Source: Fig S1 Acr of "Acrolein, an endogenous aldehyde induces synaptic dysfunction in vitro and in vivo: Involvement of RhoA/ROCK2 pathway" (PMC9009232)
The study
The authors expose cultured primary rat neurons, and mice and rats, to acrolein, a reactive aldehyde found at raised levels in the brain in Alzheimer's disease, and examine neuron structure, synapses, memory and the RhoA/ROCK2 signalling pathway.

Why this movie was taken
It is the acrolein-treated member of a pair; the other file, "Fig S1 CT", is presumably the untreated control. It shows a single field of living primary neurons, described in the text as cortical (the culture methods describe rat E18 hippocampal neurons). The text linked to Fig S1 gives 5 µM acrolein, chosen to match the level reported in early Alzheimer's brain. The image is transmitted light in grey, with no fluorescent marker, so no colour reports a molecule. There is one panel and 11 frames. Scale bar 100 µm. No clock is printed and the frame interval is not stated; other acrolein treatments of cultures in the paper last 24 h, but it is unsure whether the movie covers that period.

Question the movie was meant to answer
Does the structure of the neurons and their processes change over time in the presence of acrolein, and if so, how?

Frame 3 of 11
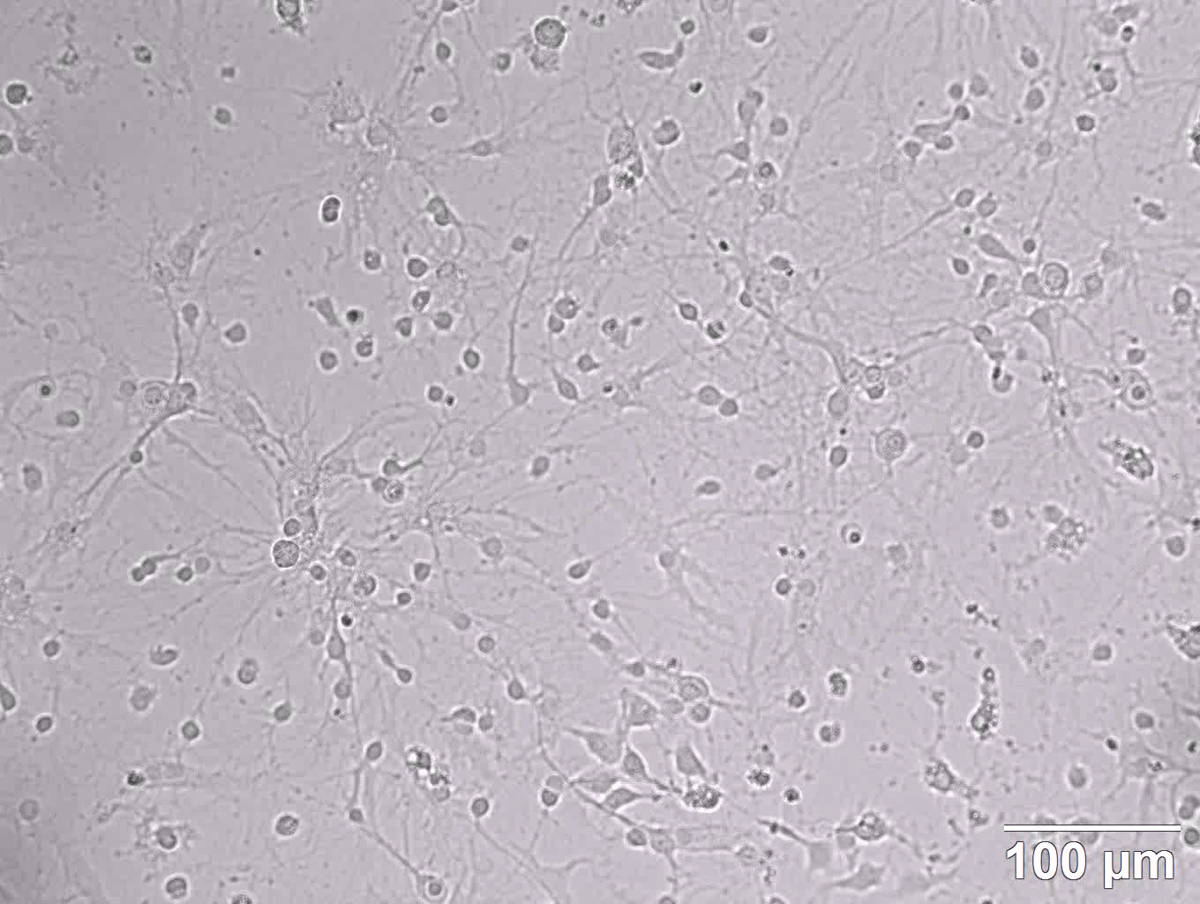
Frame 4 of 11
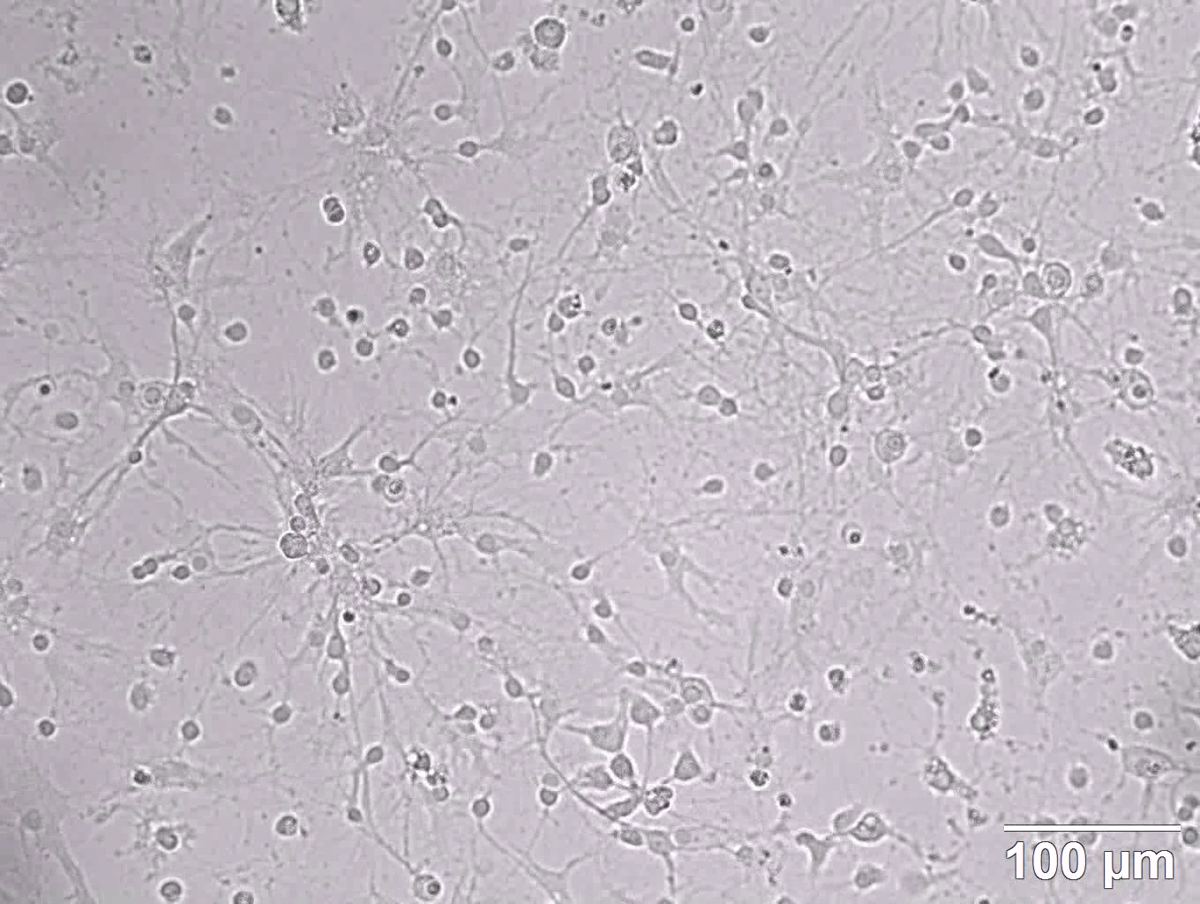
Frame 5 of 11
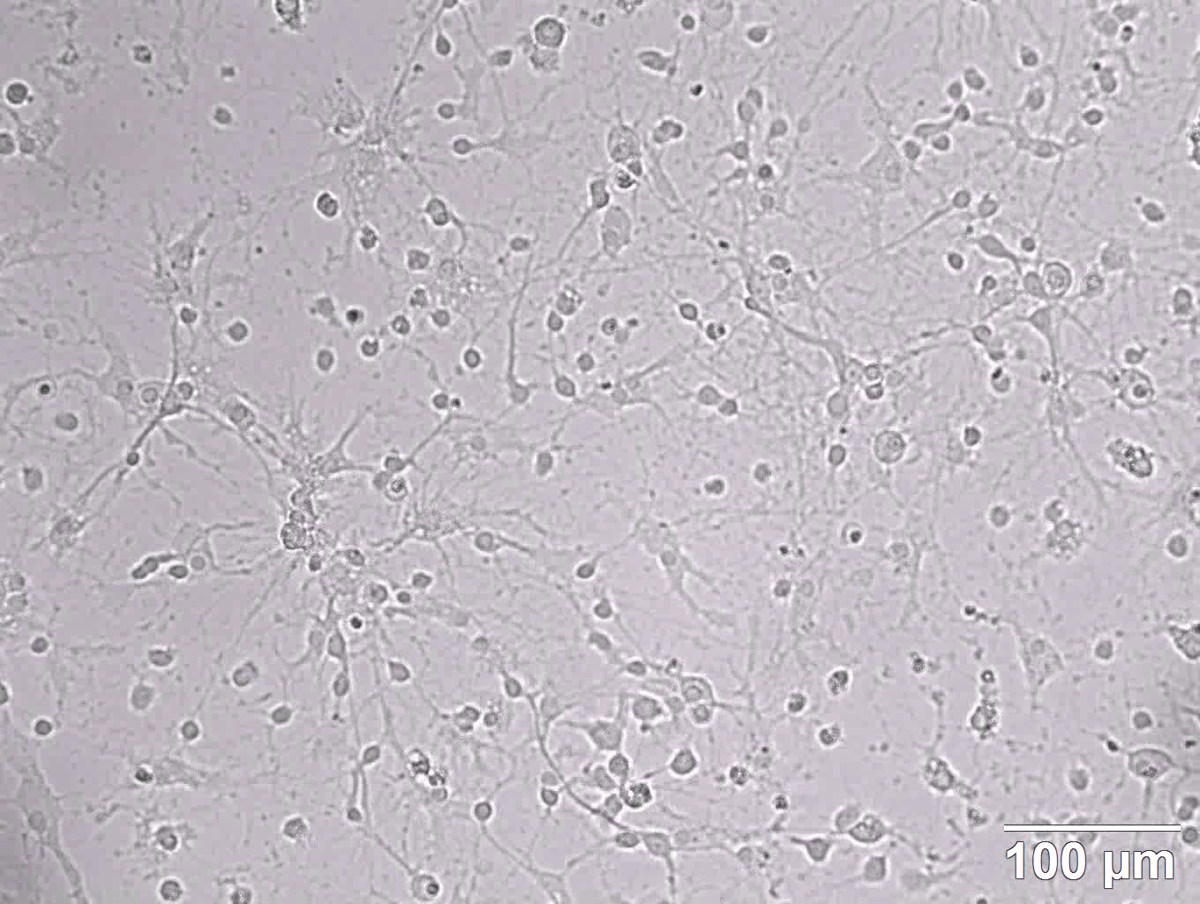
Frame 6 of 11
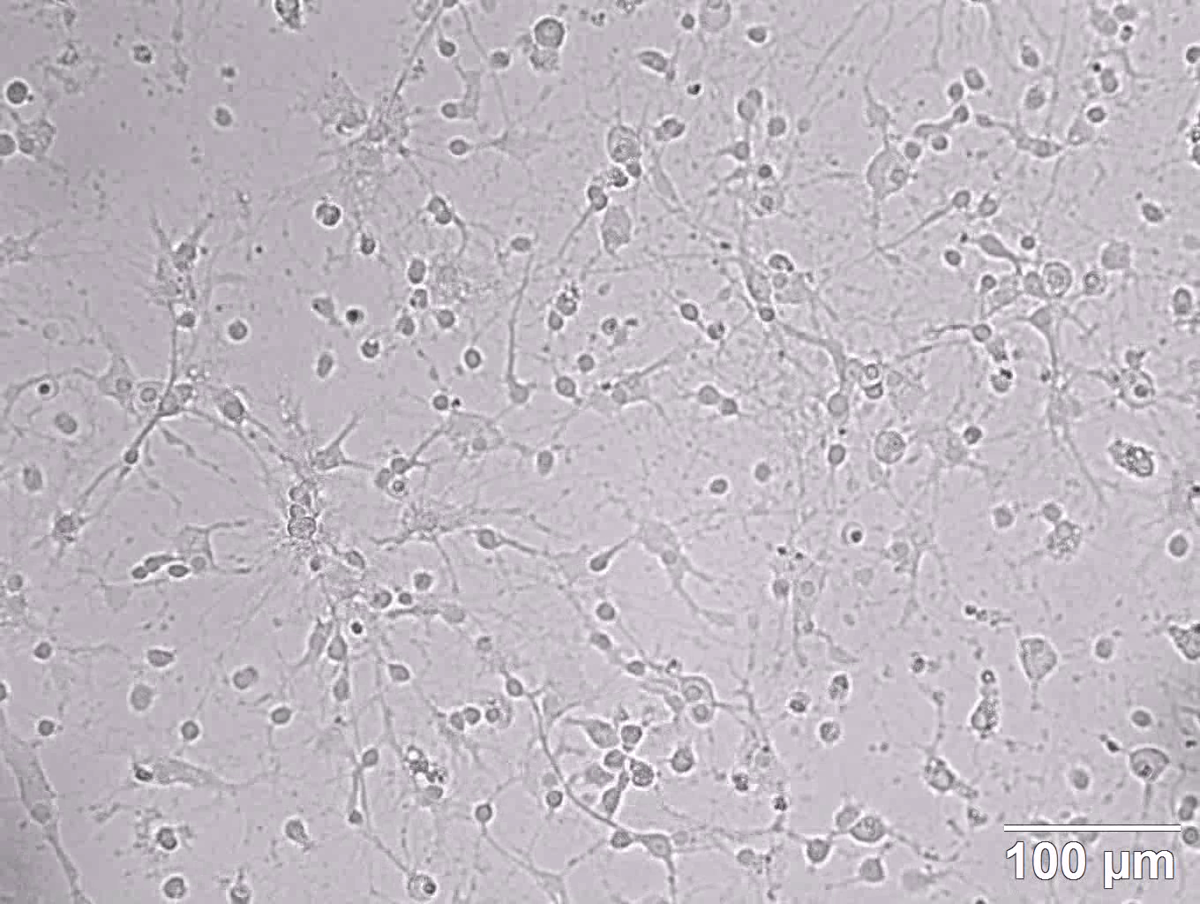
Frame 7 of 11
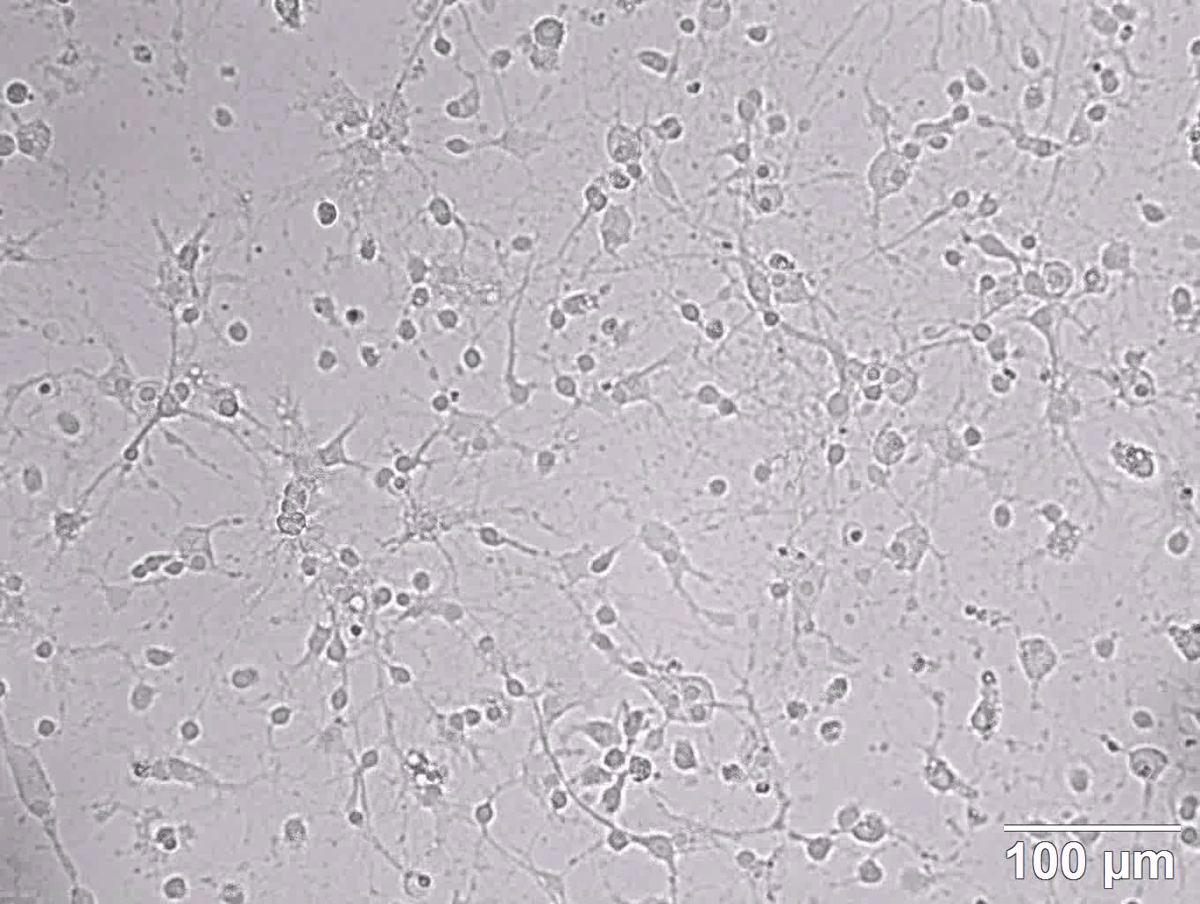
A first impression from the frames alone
Fine neurites seem to become rows of dots before most cell bodies break down. Frames 1-3 show continuous thin fibres between cells. From about frames 4-5 the same ground carries more isolated dots and short segments, whereas the main wave of cell breakdown comes in frames 9-10. Many small smooth somata remain beside the lost mesh. This order would fit distal axon fragmentation with cell-body sparing, as in known axon degeneration programmes, more than process loss secondary to soma death. It also differs from clean retraction, the outcome expected if RhoA/ROCK tension alone were acting. Focus changes in frames 1-3 and later debris are serious confounders.

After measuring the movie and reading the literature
One fine nerve fibre breaks before cells burst
In one field of acrolein-treated rat neurons, one clearly traced fibre became a fixed row of dots well before most cells broke down, but most traceable fibres stayed whole, pulled back, or were lost as their cells changed shape or died.

The general claim, that fine neurites become rows of dots before cell bodies break down, is not established. Of 14 segments that a fixed rule found continuous in frames 1-3, 9 never broke. Five did, but by eye only one became dots in place early; a second became dots only as the cell beside it disintegrated, and the rest were a process lost as a cell rounded, an obscured line and a cell edge. Five of 31 control segments also broke. Treated exceeds control by frame 8 (4 of 14 against 1 of 31, p 0.027, cut-off chosen afterwards) but not over the whole movies (p 0.24).

The single good example is real. Fibre P, upper right, is continuous in frames 1-3, breaks at frame 4 and leaves dots fixed on its path to the end. Gaps reach 15% of its length at frame 4 and 30% at frame 8. Its neighbour Q has no gap in any frame and doubles in contrast, so a local loss of focus is unlikely. P was chosen by eye; its lower part was also found by the rule.

At field level the order is suggestive. Coverage of 175 traced segments falls to 0.80 by frame 8 and levels off, while granular texture, a proxy for cells falling apart, jumps only at frame 9, from at most 3.9% to 6.6-8.4%. Control shows slower loss and no jump. But frames 1-2 also score only 0.86-0.87 on the same paths, so focus contributes; along-path variation rises in control too; and dots do not become more enriched on old paths, which fits debris for most of the late rise.

Cell bodies are not untouched meanwhile. Many round up and flat cells contract and balloon in frames 5-8. Mixed loss, mainly retraction and loss with cell change or death, with occasional fragmentation in place, is the best account of this field (about 65%). No fibre can be assigned to a soma, and no inhibitor was filmed, so distal-first loss, cell-body sparing, SARM1 and RhoA/ROCK are all untested here. The paper's 24 h endpoints report that ROCK inhibitors attenuate rupture, so dots do not argue against that pathway.

The paper already reports axonal rupture and neurite withdrawal from this movie. Acrolein-induced beading and discontinuation are published at higher dose, and mixed granular and retraction loss in time lapse is known under hemin. What remains is one pair of neighbouring fibres with different fates at 5 µM, in one field, with no stated frame interval.

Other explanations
1. Focus and compression. FOR: frames 1-2 score only 0.86-0.87 on frame-3 paths, brightness rises 165 to 187 over frames 1-3, and compression blocks are visible. AGAINST for P: later frame-to-frame shift is at most 0.3 px (cumulative 1.3 px), and Q gains contrast while P breaks. About 30% of the field-level loss; 10% for P.
2. Retraction or contraction of cells, including flat cells. FOR: checks, segment d, thickened tips. AGAINST for P: no moving tip, dots fixed. Retraction fibres left on the dish could also bead. About 50% of field-level loss (estimate).
3. Loss secondary to death of the parent cell. FOR: segment b becomes dots only as the cell disintegrates; 1 of 5 breaks follows the local granular rise; dead cells are already present at frame 3. AGAINST: 3 of 5 breaks precede the local rise, though one of these 3 or 5 is a cell edge by eye and the rise is not a parent-cell measure; a small round body at the lower end of P persists to frame 9, its link to P inferred. About 30% per fibre.
4. Settling debris. FOR: late dot rise is widespread, not concentrated on paths. AGAINST for P: dots on the path from frame 4. Explains most late dots, about 60%.
5. Culture decline or light damage. FOR: 5 of 31 control segments break, coverage falls to 0.89. AGAINST: control breaks start at frame 8 and there is no granular wave; frame intervals are unstated. About 20%.

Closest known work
Nearest: PMC9009232 (opened, source) uses this very movie for axonal rupture and neurite withdrawal with reported survival; it gives no per-fibre order.
PMC8203693 (opened): cortical neurons, acrolein 20-30 µM, fixed GAP-43 staining shows bead-like swellings, neuritic beading and discontinuation; 10 µM for 8 h no significant change; severe cell-body damage at 20-30 µM. Same agent and morphology; differs in dose and in being fixed.
PMC8534012 (opened): phase-contrast time lapse of cortical axons under hemin with granular, retraction, swelling and transport degeneration. Same mixed modes; different insult, isolated axons.
PMC10577526 (opened): corrigendum, not relevant to Fig S1.
PMC8758145 (abstract opening only): toxin activation of SARM1; a mechanism lead only.
Left as new: one live example at 5 µM of a fibre breaking while its neighbour stays whole.

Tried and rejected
Fixed-threshold ridge and dot count: contrast differs between movies, and frame 1 gave as many dots (736) as frame 4 (729). Unregistered tracing: control drifts about 3 px; displaced-path null about 0.5, replaced by a check. Hand-drawn straight kymographs missed the fibres, replaced by minimal-cost traces. Dot enrichment on old paths: tested, not found. Rule-selected segments against local granular rise and visual fate of all five breaking treated segments: narrowed the claim to 1 of 14. Control breaks were not classified by eye. Matching each fibre to its parent soma was not possible.

